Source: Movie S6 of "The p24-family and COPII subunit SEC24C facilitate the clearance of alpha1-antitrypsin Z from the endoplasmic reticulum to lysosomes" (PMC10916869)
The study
The authors express tagged alpha-1-antitrypsin Z (ATZ), a misfolding mutant of a secreted protein, in cultured cells. They use live imaging, pull-downs and knockdowns to ask how cells handle ATZ made in the endoplasmic reticulum, and whether p24-family membrane proteins such as TMP21 are involved.

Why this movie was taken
It follows ATZ and TMP21 together in living normal rat kidney (NRK) cells. Cells co-express ATZ-Venus (green), Cerulean-TMP21 (gray) and LAMP1-mCherry (red, marks lysosomes). Where green and red overlap the colour tends to yellow; gray adds to all colours, pushing them towards white. Cells were treated with 250 nM bafilomycin A1, a vacuolar ATPase inhibitor that impairs lysosomal degradation. Single merged panel, spinning disk confocal, 60x objective. The printed clock runs from 0 to 600 min over 41 frames (about 15 min apart if evenly spaced); the caption says imaging lasted 12 h. No scale bar is visible.

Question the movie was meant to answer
Where are ATZ and TMP21 relative to each other and to LAMP1-marked compartments, and does this change over hours in bafilomycin A1?

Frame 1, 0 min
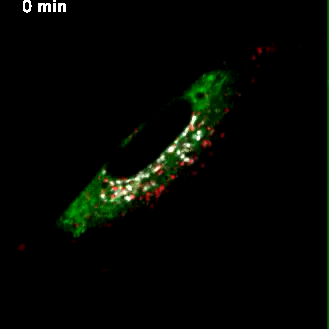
This NRK cell is making ATZ, a secretory protein that folds poorly and tends to be held in the endoplasmic reticulum. ER proteins normally fold and leave in COPII carriers for the Golgi, while misfolded ones are retained, sent to proteasomes or delivered to lysosomes; in other cells, ER subdomains loaded with ATZ fuse directly with endolysosomes (PMC12578312). TMP21, a p24-family protein, cycles between ER and Golgi and helps sort cargo, so it could escort ATZ out of the ER. Bafilomycin blocks the proton pump that acidifies lysosomes, so ATZ arriving there should be degraded poorly and build up inside LAMP1-marked compartments.

At the start, most ATZ still appears to be in the ER: it fills the cytoplasm at both ends of the elongated cell as a diffuse, faintly reticular signal and is excluded from the oval nucleus. TMP21 is concentrated in puncta and short ribbons along one side of the nucleus, an arrangement expected of Golgi and nearby ER–Golgi intermediates. These near-white structures show no more ATZ than the ER around them, so little ATZ has visibly collected there. Lysosomes are small and scattered, many on the outer side of this cluster, and most carry less ATZ than the neighbouring ER. A few pinkish spots suggest TMP21 close to or within LAMP1 compartments, but adjacent organelles could blur together.

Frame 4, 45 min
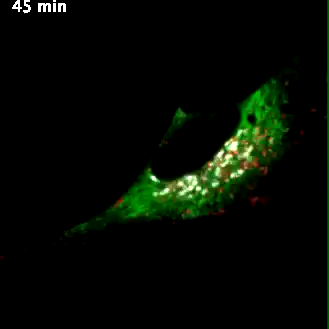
The cell is still holding most of its ATZ in the ER, while its TMP21 membranes enlarge. TMP21 structures broaden from a narrow perinuclear ribbon into chunkier clusters by 45 min. Their merged signal leans more toward ATZ, but ATZ brightens by a similar amount in the ER around them, so the shift needs no gathering of ATZ in TMP21 membranes. Continued synthesis would raise ER ATZ this way; a flatter or better-focused cell could add to it.

LAMP1 compartments lie increasingly among these clusters, and few strongly LAMP1-only spots remain. Their ATZ signal rises from well below that of neighbouring ER to slightly below it. Some ATZ may therefore be reaching lysosomes and persisting there because bafilomycin slows its breakdown, but lysosomes moving into thicker, ER-rich cytoplasm would look the same.

The cell also changes shape, thinning one end into a tail. Its abrupt shift by 45 min is probably at least partly displacement of the field, because faint LAMP1 material outside it moves the same way.

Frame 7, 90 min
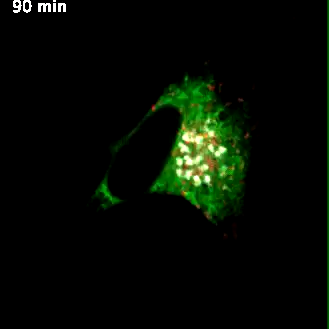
The cell is reshaping its TMP21 membranes into larger, rounder compartments beside the nucleus. The small, partly ribbon-like elements give way by 60–75 min to discrete blobs, about twenty of them packed in a juxtanuclear cluster at 90 min. ATZ in them still hardly exceeds that in the ER around them, although saturation hides it in the brightest. Their rising LAMP1 signal suggests that some contain LAMP1 or touch lysosomes. TMP21 may thus be entering lysosome-related compartments; swollen or fragmented Golgi packed among lysosomes would look similar.

Distinct LAMP1-rich puncta persist between the blobs, and their ATZ signal has climbed close to that of neighbouring ER. That fits early filling of lysosomes under bafilomycin, but overlying ER could supply it. The reticular ER still holds abundant ATZ, so any export is partial.

The cell retracts its long tail by 75 min and becomes compact, with the nucleus to one side. This shortening probably gathers the organelles into a tighter cluster, but does not by itself explain their rounding.

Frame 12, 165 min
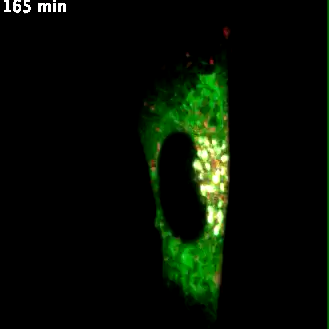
The cell begins to hold more ATZ in its TMP21 compartments than in the ER beside them, first clearly from about 135 min, and appears to add to these compartments. The juxtanuclear blobs grow more numerous and crowded by about 135 min but stay separate rather than merging into one mass. As the cell elongates again, they spread into a band along the nucleus yet remain rounded or chunky, so their form is not just a result of the earlier shortening. The nucleus is indented beside them around 135–150 min, perhaps because the cluster presses on it.

By 165 min many blobs lean more toward combined ATZ and LAMP1 signal, and more than a third of the LAMP1-rich bodies are brighter in ATZ than their surroundings. This fits ATZ accumulating in LAMP1-bearing compartments while bafilomycin slows degradation, but crowding or saturation could do the same, and swollen Golgi beside lysosomes remains possible. LAMP1-rich puncta persist between the blobs and at the cell periphery, so not every lysosome has visibly acquired ATZ.

The ER stays full of ATZ, suggesting that continuing synthesis or retention offsets any export.

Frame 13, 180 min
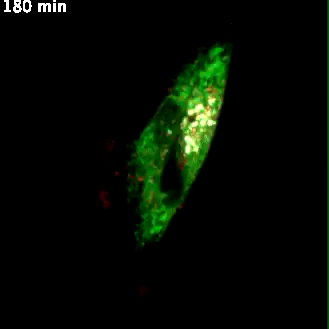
The cell contracts again within this 15-min interval, pulling in both ends and tilting its long axis, and its ATZ–TMP21 compartments survive the reshaping. The band that ran along the nucleus is now a shorter, tighter group near one end of it, still made of distinct rounded blobs, with a few packed too closely to separate. This supports the idea that cell shape sets how the compartments are spread, while their rounded form is a more lasting property.

The nucleus probably has not shrunk as much as it seems: ATZ-bearing ER now lies hazily over part of it, so the optical section is likely grazing its upper or lower surface as the cell changes height. The apparently fewer, smaller blobs therefore cannot be read as clearance of ATZ.

ER at both ends still holds abundant ATZ. Faint LAMP1 patches lie beyond the visible ATZ edge, perhaps lysosomes in a thin, ER-poor margin or in a neighbouring cell.

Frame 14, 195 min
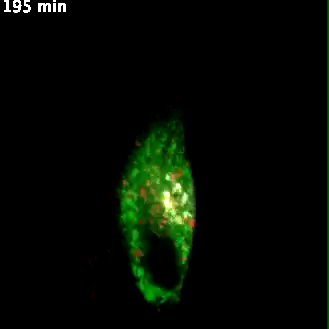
The cell rounds up further into a short, upright oval, carrying its organelles with it. Most of its large shift looks like displacement of the field rather than migration, because faint LAMP1 patches outside the cell move in the same direction by a similar distance. The nucleus now sits near one end as a clear, ATZ-free oval, supporting the earlier view that its narrowing at 180 min was a sectioning effect. The ATZ–TMP21 cluster lies beside its inward-facing end, on the side toward the larger mass of cytoplasm.

That cluster has fewer bright blobs and looser edges. One elongated compartment leans strongly toward ATZ plus LAMP1, while others still look near-white, so the compartments probably differ in their TMP21 content. LAMP1-rich bodies stand out around them, some larger and mixed with ATZ, as expected if undegraded ATZ is held in lysosomes. A different optical plane could explain both the apparent thinning and the newly visible lysosomes, so neither shows clearance or fresh delivery. ATZ remains throughout the ER, dimmer toward the tapering end, where the cell may be thinner.

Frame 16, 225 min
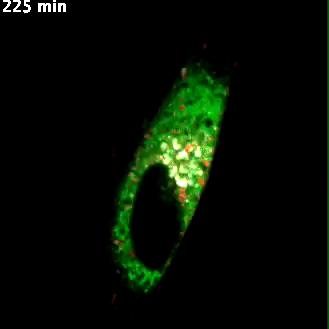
The cell spreads again, and its ATZ–TMP21 compartments reappear in force, so their thinning at 180–195 min was mostly a matter of shape and optical plane rather than clearance. By 210 min a dense group is back beside the nucleus, and by 225 min it has opened into well over a dozen distinct rounded bodies. The nucleus also regains a large oval profile. The cluster lies between the nucleus and the broadening, ER-rich end, a polarity common in migrating cells, with that end probably leading.

Most of these bodies are near-white again, so the lean toward ATZ plus LAMP1 noted at 165 min was not a steady trend, and progressive Cerulean bleaching is a weaker explanation for it. LAMP1-rich lysosomes still sit between and around them, leaving mixed lysosomes or swollen Golgi unresolved.

A round ATZ-free void lies in the ER near the cluster, much like the one ahead of the nucleus in many earlier frames since 0 min, so it is probably a long-lived organelle back in view. A lipid droplet or a vacuole would fit; its presence from the start means bafilomycin need not have produced it.

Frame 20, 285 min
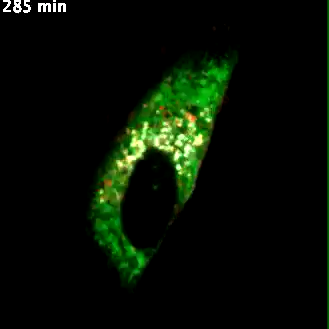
The cell redistributes its ATZ–TMP21 compartments around the nucleus. They are still a compact group of large rounded bodies at 240 min, reach over the nuclear pole by 255 min, and by 285 min form an arc extending partway down the opposite flank. The cell stays elongated, so contraction cannot explain this spread. However, that flank's cytoplasm widens as they arrive, making room for them; motor transport along microtubules probably also contributes.

From about 270 min many bodies look smaller and more numerous, perhaps through fission or new small carriers, although a shifted optical plane could do this too. My emphasis on lasting large, rounded forms should therefore be softened.

The compartments also differ by place: those on the newly occupied flank lean more toward ATZ plus LAMP1, while many on the original side remain pale, with more apparent TMP21. Mixed lysosomal and Golgi-related populations would fit. LAMP1-rich bodies persist mainly around the margins, and ER throughout the cell still holds abundant ATZ.

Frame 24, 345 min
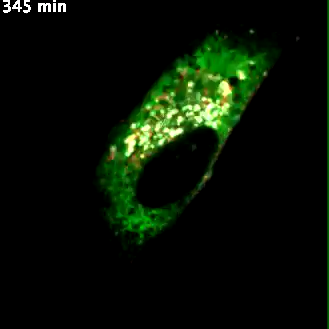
The cell reorients its nucleus and gathers its ATZ–TMP21 compartments onto one side of it. The arc still straddles the nuclear pole at 300 min, but the original flank largely empties by 315–330 min. As the nucleus turns by about 30° and lies against the opposite cell edge, the compartments form a broad belt between it and the wide, ER-rich end. The spread around the nucleus at 285 min was therefore a passing arrangement. Nuclear rotation and microtubule-based positioning probably both contribute, while the narrow end shortens and the cell broadens.

Dozens of separate bodies remain, with no net sign of clearance. Most look near-white, and those leaning toward ATZ plus LAMP1 now occur at both ends of the belt, weakening the regional difference I described. LAMP1-rich spots still intermingle with them, so mixed lysosomes versus swollen Golgi remains unresolved.

A few small puncta carrying TMP21 now lie in or beyond the thin front margin, where at 0–60 min isolated spots were mainly LAMP1-only. TMP21-bearing organelles are therefore reaching the periphery, possibly as endolysosomes or post-Golgi carriers.

ATZ still fills the ER, whose network shows clearly at the rear by 345 min, perhaps because the cell is flatter there. Round ATZ-free voids recur beside the compartments, two at 300 min, compatible with vacuoles or lipid droplets.

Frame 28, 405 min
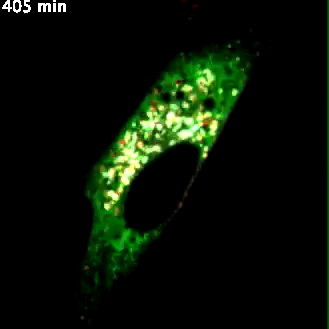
The cell adds to its TMP21-bearing compartments, with no visible clearance more than six hours into the movie. The area of strong TMP21 signal grows by about a third by 360 min and stays high, while the ER's ATZ signal hardly changes, so this is not general brightening. The belt extends along the nuclear flank and forward into the ER-rich end, where a curved chain of bodies has formed by 405 min. Some bodies beside the nuclear pole look fused into larger plates at 375–390 min, but separate ones return by 405 min, so this was probably crowding or transient contact rather than lasting fusion.

LAMP1-rich spots remain distinct among the near-white bodies, but they now coincide more often with strong TMP21 signal. That fits TMP21 entering lysosomes where turnover is blocked, although swollen Golgi crowded against lysosomes is still possible.

One ATZ-free void stays beside the belt throughout, and others join it, making three clear ones by 405 min. They are therefore lasting organelles, perhaps bafilomycin-swollen vacuoles or lipid droplets; they lack a clear LAMP1 rim.

The cell lengthens and extends a thin rear tail again, while ATZ still fills the ER.

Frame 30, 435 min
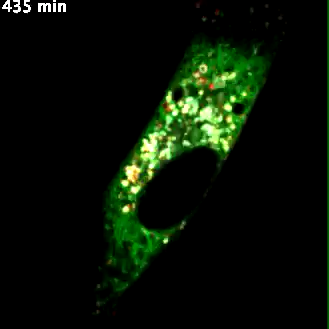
The cell appears to be sorting its accumulated ATZ–TMP21 material into coarser groups that differ in composition. By 420 min, and more clearly at 435 min, the continuous belt breaks into clumps. Those near the nuclear pole look rich in ATZ and TMP21 with little LAMP1, while bodies along both flanks lean toward ATZ plus LAMP1, including a tight clump beside the nucleus. This fits a swollen Golgi-related population coexisting with lysosomes that hold undegraded ATZ, and partly revives the regional difference I had played down at 345 min.

Dim, rounded patches open among the central clumps, and a small ring with a dark lumen appears toward the ER-rich end. Swelling of compartments under bafilomycin could produce both, though out-of-focus bodies or vesicles clustered around a vacuole would look similar. Two ATZ-free voids remain distinct, fewer than at 405 min, so not all of them stay in view.

Scattered LAMP1-bearing and mixed puncta lie beyond the ATZ-rich front, probably in a thin lamella. The belt looks less dense, but the change in grouping and plane prevents reading this as clearance.

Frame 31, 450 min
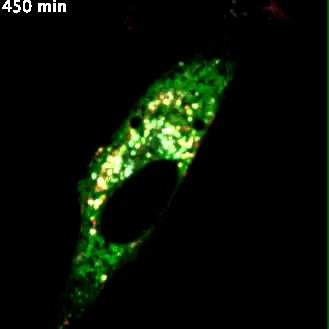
The cell repacks its ATZ–TMP21 compartments as its broad front narrows, but the sorting seen at 435 min holds. Near the nuclear pole, bodies still look rich in ATZ and TMP21, now as a dense mass of finer elements. Those along the nuclear flank, near the opposite cell edge and toward the ER-rich end lean toward ATZ plus LAMP1. Persistence through this reshaping strengthens the case for two populations, probably Golgi-related membranes and lysosomes holding undegraded ATZ, although many bodies remain too crowded to assign.

The dim patches among the central clumps have mostly closed and the small ring is no longer evident, so they were transient or plane-dependent and are weak evidence for swelling. The two ATZ-free voids keep their places on either side of the cluster, as expected of stable organelles.

ATZ-bearing ER turns coarser and patchier, especially at the rear, perhaps from cell thickening or a different plane. Nothing indicates clearance.

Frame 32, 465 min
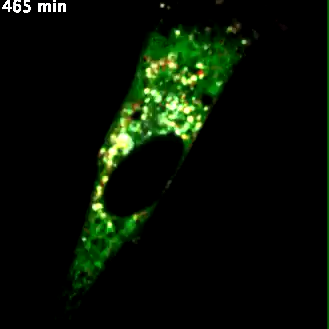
The cell moves forward as its front broadens again, and its crowded ATZ–TMP21 compartments loosen into separate bodies. The nucleus advances with the front, supporting whole-cell migration, although stage drift could add to the displacement. The fine, dense mass near the nuclear pole opens into distinct rounded bodies, a few with dimmer centres, so part of its earlier density was packing. Those bodies still look rich in ATZ and TMP21, while mixed LAMP1-bearing bodies form two groups farther forward, keeping the partial sorting seen since 435 min.

On the nuclear flank, several bodies give way to one large, rounded, near-saturated structure. Fusion of compartments holding undegraded ATZ would fit, but so would a tight, unresolved clump, as with the transient plates at 375–390 min.

ATZ-bearing ER looks smoother at the front and openly meshed at the rear, probably reflecting local thickness or plane. Both ATZ-free voids persist, one now smaller and irregular.

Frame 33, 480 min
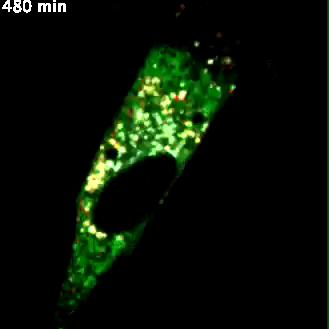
The cell holds its position more than it appears to: its rearward shift is mostly displacement of the field, because faint LAMP1-bearing material outside the cell moves the same way by at least as much. This is therefore no evidence of retreat. The ER-rich front does pull in locally at one corner, leaving mixed puncta beyond its edge, probably in a thin lamella.

The large, near-saturated structure on the nuclear flank is now an irregular, lobed clump leaning toward ATZ plus LAMP1. This favours transient crowding of lysosome-related bodies over lasting fusion. The clump and the nearby ATZ-free void both move rearward relative to the nucleus, suggesting that this flank's cytoplasm shifts as a unit. The void is rounder and larger again, so its shrinkage at 465 min was probably sectional.

Near the nuclear pole, ATZ–TMP21 membranes include short, ribbon-like pieces hugging the nuclear edge, with little LAMP1. Their form supports a Golgi-related identity, though crowded bodies could blur into ribbons. The partial sorting persists, with no sign of clearance.

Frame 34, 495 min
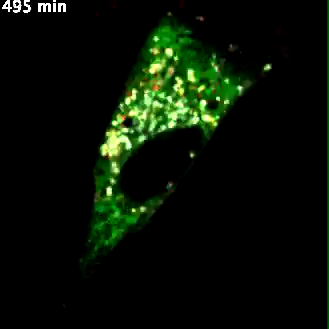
The cell spreads its front and draws up its rear: the front fans out and the body shortens by about 15% while widening by a similar share. This is real reshaping, but the accompanying forward jump of the nucleus is mostly displacement of the field, since faint material outside the cell moves the same way by a similar distance. The movie therefore does not show a surge of migration here.

The compartments largely travel with the cell. The lobed flank clump and both ATZ-free voids keep roughly their places relative to the nucleus, while mixed LAMP1–ATZ bodies spread farther into the front. The clump is more compact and near-saturated again, with a paler hooked element beside it, consistent with repeated crowding, though fusion cannot be excluded.

Most ribbon-like pieces along the nuclear edge now appear as rounded bodies, so the shape I used at 480 min is weak evidence for Golgi identity. Two puncta stand out in the thin cytoplasm on the opposite nuclear flank, perhaps newly transported or newly in focus. ATZ still fills the ER, and nothing suggests clearance.

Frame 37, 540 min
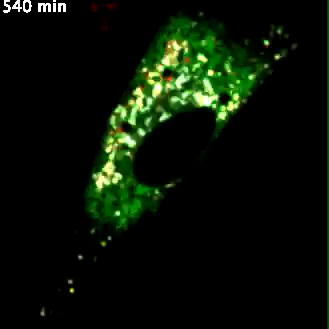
The cell draws its ER-rich body in from the rear, and ATZ-bearing puncta become visible in the space it vacates. By 540 min they form a sparse trail, probably inside a thin tail or retraction fibre. Others gather beyond the front's ER margin. These isolated puncta are informative because overlying ER and crowding can hardly explain their mixed signals: about two thirds carry clear TMP21 and a similar share carry ATZ, while over a quarter show both plus LAMP1. At 0–60 min about half of such isolated spots were LAMP1-only and very few carried TMP21. Their distance from the nucleus favours endolysosomes over Golgi. LAMP1-bearing bodies of a neighbouring cell show neither other label, which argues against mCherry bleed-through, though Cerulean–Venus bleed-through is not excluded.

Near the nuclear pole, ATZ–TMP21 membranes become ribbon- or rod-like at 510 min, look rounder at 525 min and are elongated again by 540 min. This recurrence partly restores the case for Golgi-related membranes.

The flank clump strings out at 510 min, then regroups farther rearward as distinct bodies, so crowding explains it better than fusion. A third ATZ-free void persists beside LAMP1-rich spots near the front. No clearance is evident.

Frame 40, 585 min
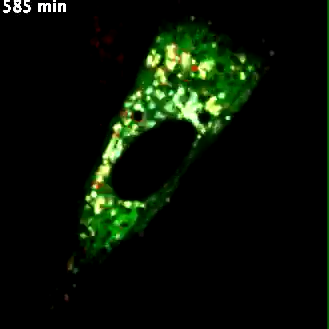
The cell moves its nucleus rearward and against one edge, squeezing the compartments on that flank into a near single-file chain. ATZ-bearing ER pushes back into the rear by 570–585 min, reversing the withdrawal at 540 min. ER also reaches the front corner where isolated puncta had lain, and similar puncta now sit inside its margin, supporting their location in this cell's thin lamella.

The partial sorting becomes clearer: ATZ–TMP21-rich membranes form a branched, pale mass against the nuclear pole, probably Golgi-related, while bodies leaning toward ATZ plus LAMP1 lie farther forward, across a band of ER. Crowding still hides individual boundaries, and the flank chain appears mixed.

One ATZ-free void near the nucleus has LAMP1 signal around about half of its edge at 585 min. Similar partial edges were already present at 495 and 540–555 min, while another void nearby shows little LAMP1. The recurring edge favours a bafilomycin-swollen endolysosome for this one void, though lysosomes clustered around a lipid droplet could look similar. Nothing suggests clearance.

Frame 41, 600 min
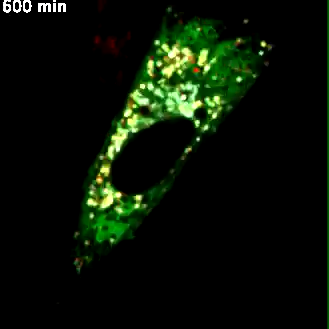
The cell ends the recording still holding ATZ in two partly sorted pools. A pale ATZ–TMP21 mass, probably Golgi-related, stays against the nuclear pole. Bodies leaning toward ATZ plus LAMP1 gather farther forward, now more tightly grouped, as expected if lysosomes retain undegraded ATZ under bafilomycin. The crowded flank chain shifts toward that mixed signal, and a round body with LAMP1 beside it sits within the pale mass, so the two pools touch or intermix.

Several small puncta now line the thin cytoplasm on the opposite nuclear flank, where little was visible 15 min earlier. Microtubule transport could bring them there, but so could a small focus change. The rear trail shortens as its outermost puncta fade or are drawn in.

The LAMP1 edge around the void is dimmer and less complete, weakening my endolysosome reading from 585 min. ATZ still fills the ER, and ten hours have brought no visible clearance; without an untreated cell, however, the movie cannot show how much of this is due to bafilomycin.

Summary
This NRK cell keeps much of its ATZ in the ER for ten hours while ATZ also builds up in compartments beside the nucleus. From other work, TMP21 cycles between ER and Golgi, and ATZ reaching endolysosomes accumulates there under bafilomycin (PMC12578312). At 0 min ATZ is mostly reticular, TMP21 forms a narrow perinuclear ribbon with puncta holding no more ATZ than nearby ER, and most LAMP1 spots carry less. By 60–90 min the TMP21 structures become rounded bodies, but ATZ in them first clearly exceeds the surrounding ER from about 135 min. They persist through contraction (180 min), when their apparent thinning was mostly sectional, and TMP21-bearing area grows again at about 360 min into a thick belt. Two partly sorted pools are evident from about 435 min: a paler ATZ–TMP21 pool at the nuclear pole, probably Golgi-related, and bodies leaning toward ATZ plus LAMP1 on the flank and farther forward, probably lysosomes holding undegraded ATZ. Both remain at 600 min. ER signal near the compartments falls by about a third after 240 min, though the cell also spreads and thins. The cell repeatedly changes shape, but several of its largest jumps are shared with material outside it and are mostly displacement of the field, not migration.

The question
The movie answers this partly. ATZ in LAMP1-rich bodies rises from about two thirds of the surrounding signal at 0 min to near equality at 150–345 min. By 450–600 min about a third to over half of these bodies are clearly brighter in ATZ than their surroundings, supporting late accumulation in LAMP1-bearing compartments. TMP21 signal at LAMP1 bodies also rises, mainly from about 360 min. Isolated peripheral puncta are the least crowded evidence: about half are LAMP1-only and few carry TMP21 at 0–60 min, whereas at 495–540 min about two thirds carry TMP21 and over a quarter show all three. Some TMP21 therefore probably reaches lysosomes with ATZ, but the late pale pool (480, 600 min) has little evident LAMP1. In the companion movie with 3-methyladenine and TMED9, pale juxtanuclear bodies also form, so such bodies alone do not show lysosomal delivery. A saturated merge cannot separate three-way overlap from neighbouring organelles, and one cell without an untreated control cannot show TMP21-dependent delivery or bafilomycin's contribution.

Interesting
ATZ-free round voids recur in the ER, often beside the compartments. A small one is already visible at 0 min, so bafilomycin need not have caused them all. One repeatedly has LAMP1 around part of its edge (495–585 min), another nearby hardly at all. They could be lipid droplets or swollen endolysosomes; I am confident they recur, unsure what they are. Lipid-droplet dye, fluid-phase dextran and an untreated cell would help.

TMP21 membranes change from ribbon to rounded bodies by 90 min, then to a branched pale mass by 585 min. This may be Golgi swelling and partial reassembly. Confidence is moderate for the shape changes, low for the cause. Cis- and trans-Golgi markers, with vehicle and washout controls, would test it.

Small puncta carrying TMP21, many also with ATZ, appear at the thin edges from about 300 min and in the rear trail at 510–585 min. They may be lysosomes dispersing outward or being left in retraction fibres. Confidence is moderate that they appear, low for the route. Faster separate-channel imaging, single-colour controls and nocodazole could distinguish transport, bleed-through and focus changes.

